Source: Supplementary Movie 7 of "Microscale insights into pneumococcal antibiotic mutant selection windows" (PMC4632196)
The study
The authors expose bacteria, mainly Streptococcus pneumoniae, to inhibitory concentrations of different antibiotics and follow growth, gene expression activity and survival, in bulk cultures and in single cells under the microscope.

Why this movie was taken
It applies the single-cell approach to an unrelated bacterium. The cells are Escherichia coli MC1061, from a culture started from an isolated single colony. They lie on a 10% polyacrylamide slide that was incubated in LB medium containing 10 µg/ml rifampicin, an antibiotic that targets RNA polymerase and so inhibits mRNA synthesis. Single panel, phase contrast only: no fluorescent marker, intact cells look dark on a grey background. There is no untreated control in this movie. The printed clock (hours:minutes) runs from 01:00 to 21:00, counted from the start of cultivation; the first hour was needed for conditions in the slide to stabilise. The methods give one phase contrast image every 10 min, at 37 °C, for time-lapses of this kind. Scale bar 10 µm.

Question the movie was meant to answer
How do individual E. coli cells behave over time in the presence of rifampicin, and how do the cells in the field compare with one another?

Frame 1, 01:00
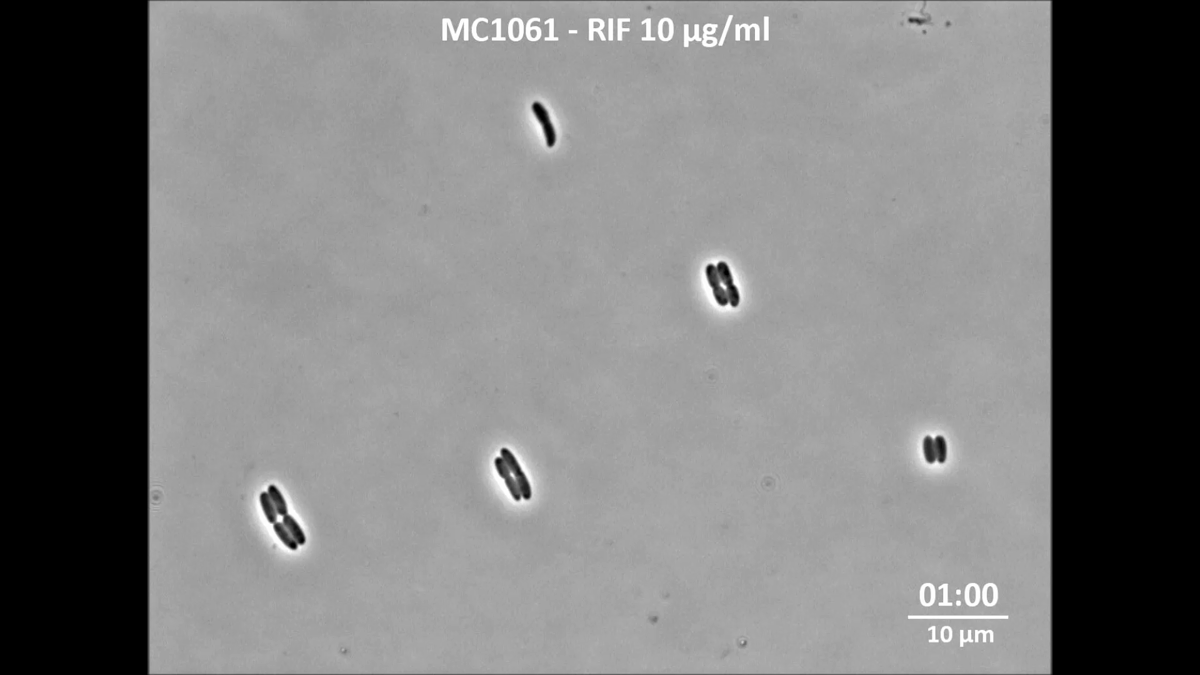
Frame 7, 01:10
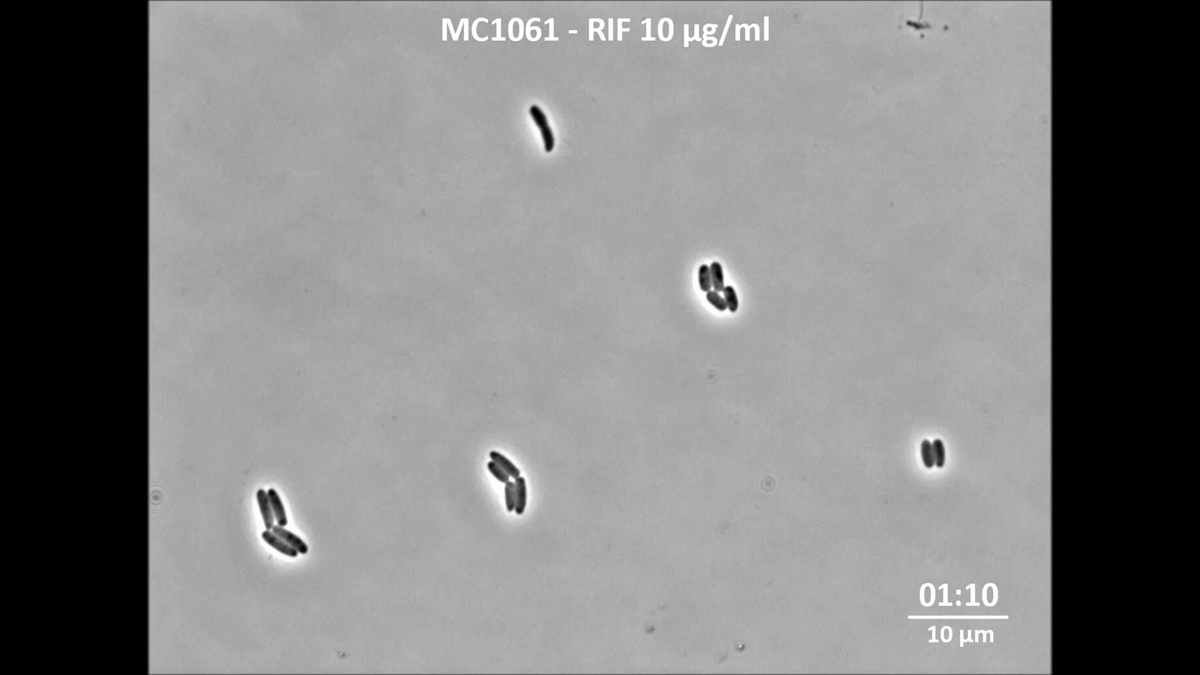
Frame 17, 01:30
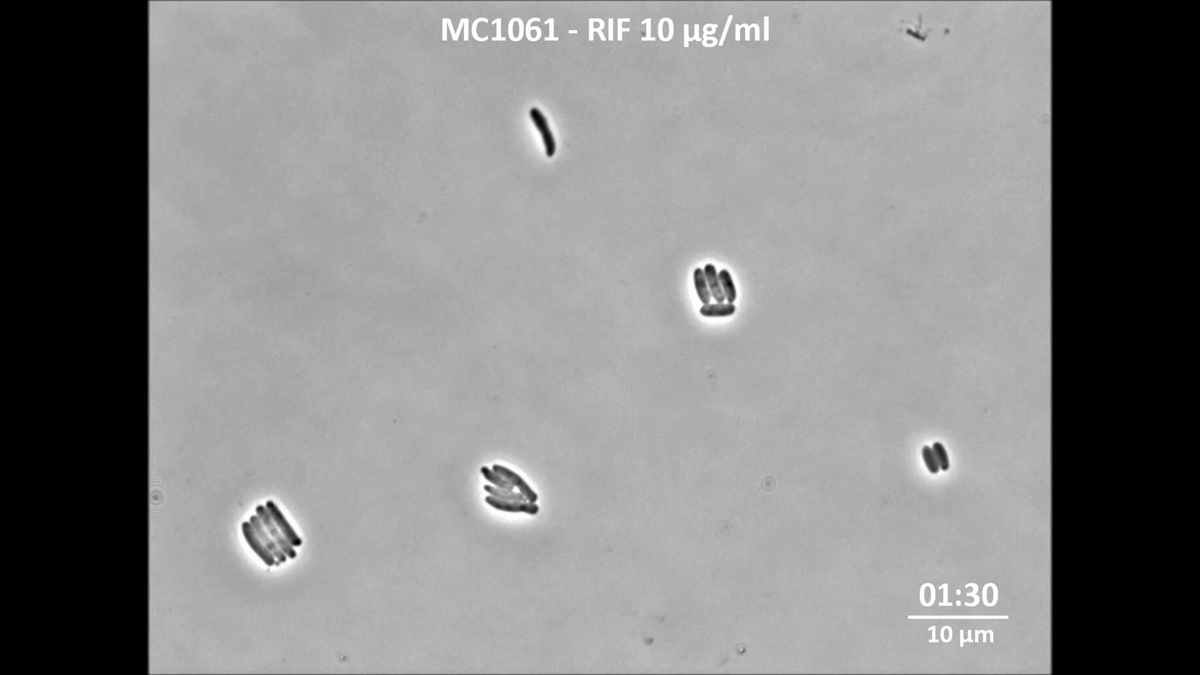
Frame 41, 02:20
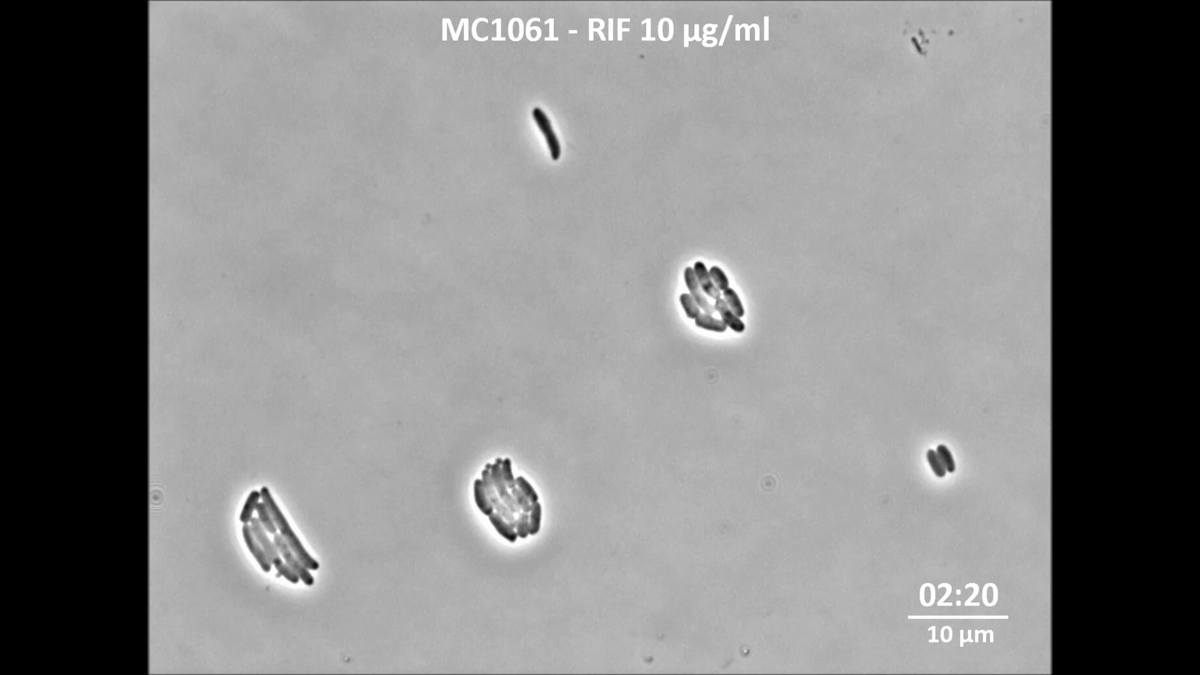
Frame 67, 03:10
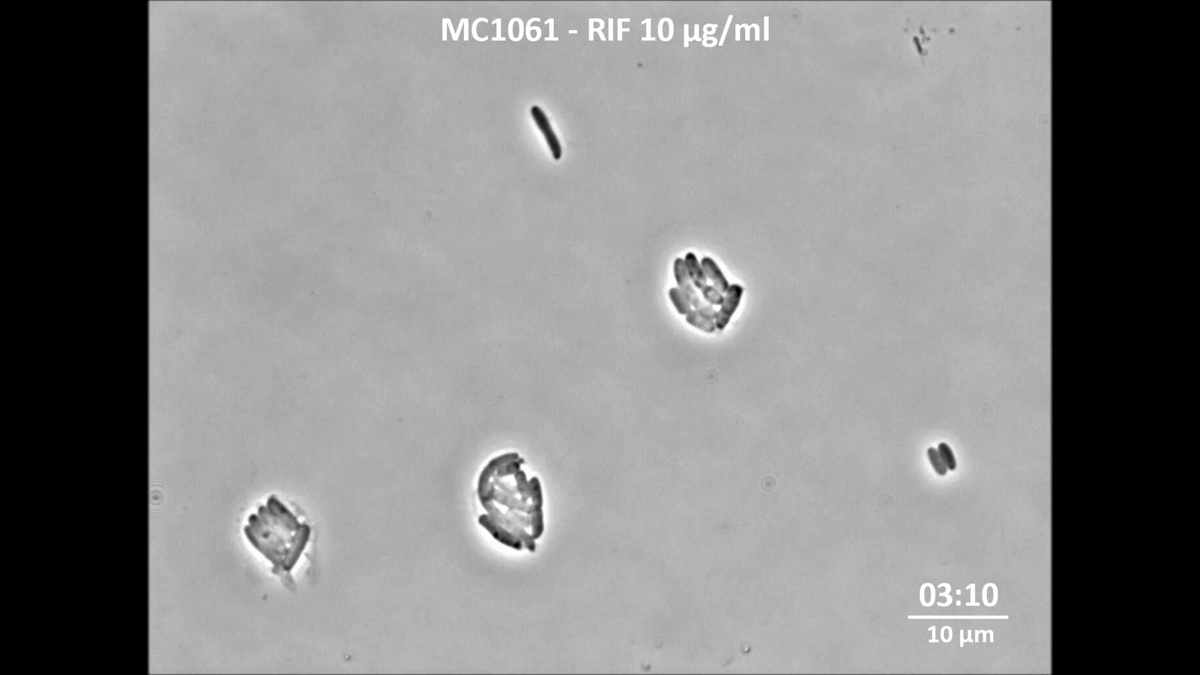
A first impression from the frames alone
The cell that had not yet multiplied founds the only lasting lineage. Seen: the solitary cell creeps from about 5 to 6.4 µm over more than two hours, speeds up at about 03:40, divides by 04:40 and founds a colony that lasts to 21:00. The three groups that were already dividing mostly break down. Inference: slow early growth may protect against damage that needs active growth under partial transcription block, or the cell may carry an rpoB mutation. The two are compatible. With one survivor, chance cannot be excluded. The inversion is notable because lag is usually linked to tolerance of cell-wall drugs and DNA-damaging drugs, and less clearly to tolerance of a transcription inhibitor.

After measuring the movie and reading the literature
Late-starting E. coli cell founds the only colony
In one field under rifampicin, one E. coli founder of five made a lasting colony, and it was a cell that barely grew for the first hours; a second slow founder never grew, so the field cannot show that slow growth protects.

The tests that would settle this finding cannot be run on the movie: many founders with known lag, a drug-free E. coli control, and recovery of the colony with rpoB sequencing. The nearest test available, on pneumococcal founders, came out against the idea.

What is seen is clear. At 01:00 the field holds five founders: three groups of four cells, one solitary rod, and a pair at the right that the first reader left out. The groups double in area in 39-49 min over the next hour, then break down; one loses many cells at about 02:40 and the others decay over the following hours. The rod lengthens only from 4.8 to 6.25 µm by 03:40, with a doubling time of 7-8 h. It then accelerates, divides at 04:30-04:40, and its lineage doubles in about 50 min. Colony growth slows later but the colony lasts to 21:00. So the only lasting colony, 1 of 5 founders, does come from the cell that had not multiplied.

What is untested is the cause. The pair is slower still and never divides in 20 h. Thus 1 of 2 slow founders makes a colony, against 0 of 3 fast ones, and chance gives the rod its place one time in five. Slow growth is not enough to found a colony. Nor does growth under the drug suffice to kill, since the rod's own descendants grow well on the same slide. In 12 pneumococcal founders early growth correlates positively with later growth, at +0.54 with p = 0.07; on rifampicin the winner was intermediate. This is another species, so the evidence against is weak.

The best explanation is variation between cells near the inhibitory dose, with the lagging cell adapting before it grows. Bulk MC1061 at 3.2 µg/ml regrows from about 4.7 h with overlapping duplicates, which suits a common response better than rare mutants. Mycobacterial growers resume after a delay with wild-type rpoB resistance regions, and rifampicin makes E. coli microcolonies grow unevenly. A mutant is unlikely but was not excluded by sequencing. Uneven drug in the gel is possible, although a neighbouring group dies.

The source paper prints this very field in Supplementary Fig. 12 and reads it as subpopulations with decreased susceptibility. Its Fig. 2 shows opposite fates for pneumococci on rifampicin. It does not comment on the lag, and its crop omits the pair. What might be new, an inverse link between early growth and fate, rests on one lineage.

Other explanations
(a) Chance, no link between lag and fate: about 0.2 as the full account, never excluded. The solitary founder being the one winner of five has chance 1/5; 'neither slow founder breaks down, all three fast ones do' has exact p = 1/10, grouped after the fact. FOR: no inverse link in 12 pneumococcal founders. (b) Slow early growth itself protects: about 0.1. FOR: 2 of 2 slow founders kept intact cells. AGAINST: 1 of these 2 founds nothing; the winner later grows with a 50-54 min doubling on the same slide, so growth under drug is not enough to kill; pneumococcal trend is the other way. (c) Pre-existing rpoB mutant: about 0.05. AGAINST: an initial doubling near 7 h then 50 min fits a fixed resistance allele poorly; such mutants are rare (established knowledge). FOR: nothing was sequenced and the choice of field is not stated; a fresh mutation is not excluded. (d) Uneven or decaying drug in the gel: about 0.05. FOR: methods admit variable slide saturation. AGAINST: a neighbouring group dies; the pair never resumes. (e) Contaminant: unlikely, culture re-streaked. (f) Display or tracking artefact: rejected.

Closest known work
PMC4632196 (source, opened): same cells and fates in stills; lag not discussed. This is the nearest. PMC6181997 (opened): M. smegmatis on rifampicin; about 13% of 150 cells grow, after a delay that lengthens with dose; RpoB rises first; colonies are wild-type in the rpoB resistance region. Same: delayed growers, apparently without mutation. Differs: genus; most others stay unchanged and do not grow first then break down; survival not tied to cell size or prior RpoB. PMC11835381 (opened): E. coli microcolonies over about three hours; rifampicin causes a substantial rise in growth-rate heterogeneity; role in survival stated as unclear; no late fates. PMC10782999 (opened): genes countering rifampicin killing in E. coli, bulk. PMC10586251 (opened): bulk E. coli rifampicin kill curves. PMC12864937 (title and opening only): UPEC ampicillin survival independent of growth rate. What is left as new: only the possible inverse link of early growth and lineage fate in E. coli on rifampicin, with one winner.

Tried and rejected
First masks missed the pair or included the black border; redone. Group areas after about 02:30 dropped, as pale cells leave the mask. Colony area with halo replaced by a check, which still has failed time points. Pair width dropped, as touching cells merged. The 12-founder pneumococcal test came out against the idea; it pools three drugs and one ERY founder, leaves out two ERY founders that merged and one TET founder lost by 13:00, and one CHL founder lies at the panel edge. Literature searches gave no direct match. Not runnable here: many founders with known lag, drug-free E. coli, recovery and rpoB sequencing.

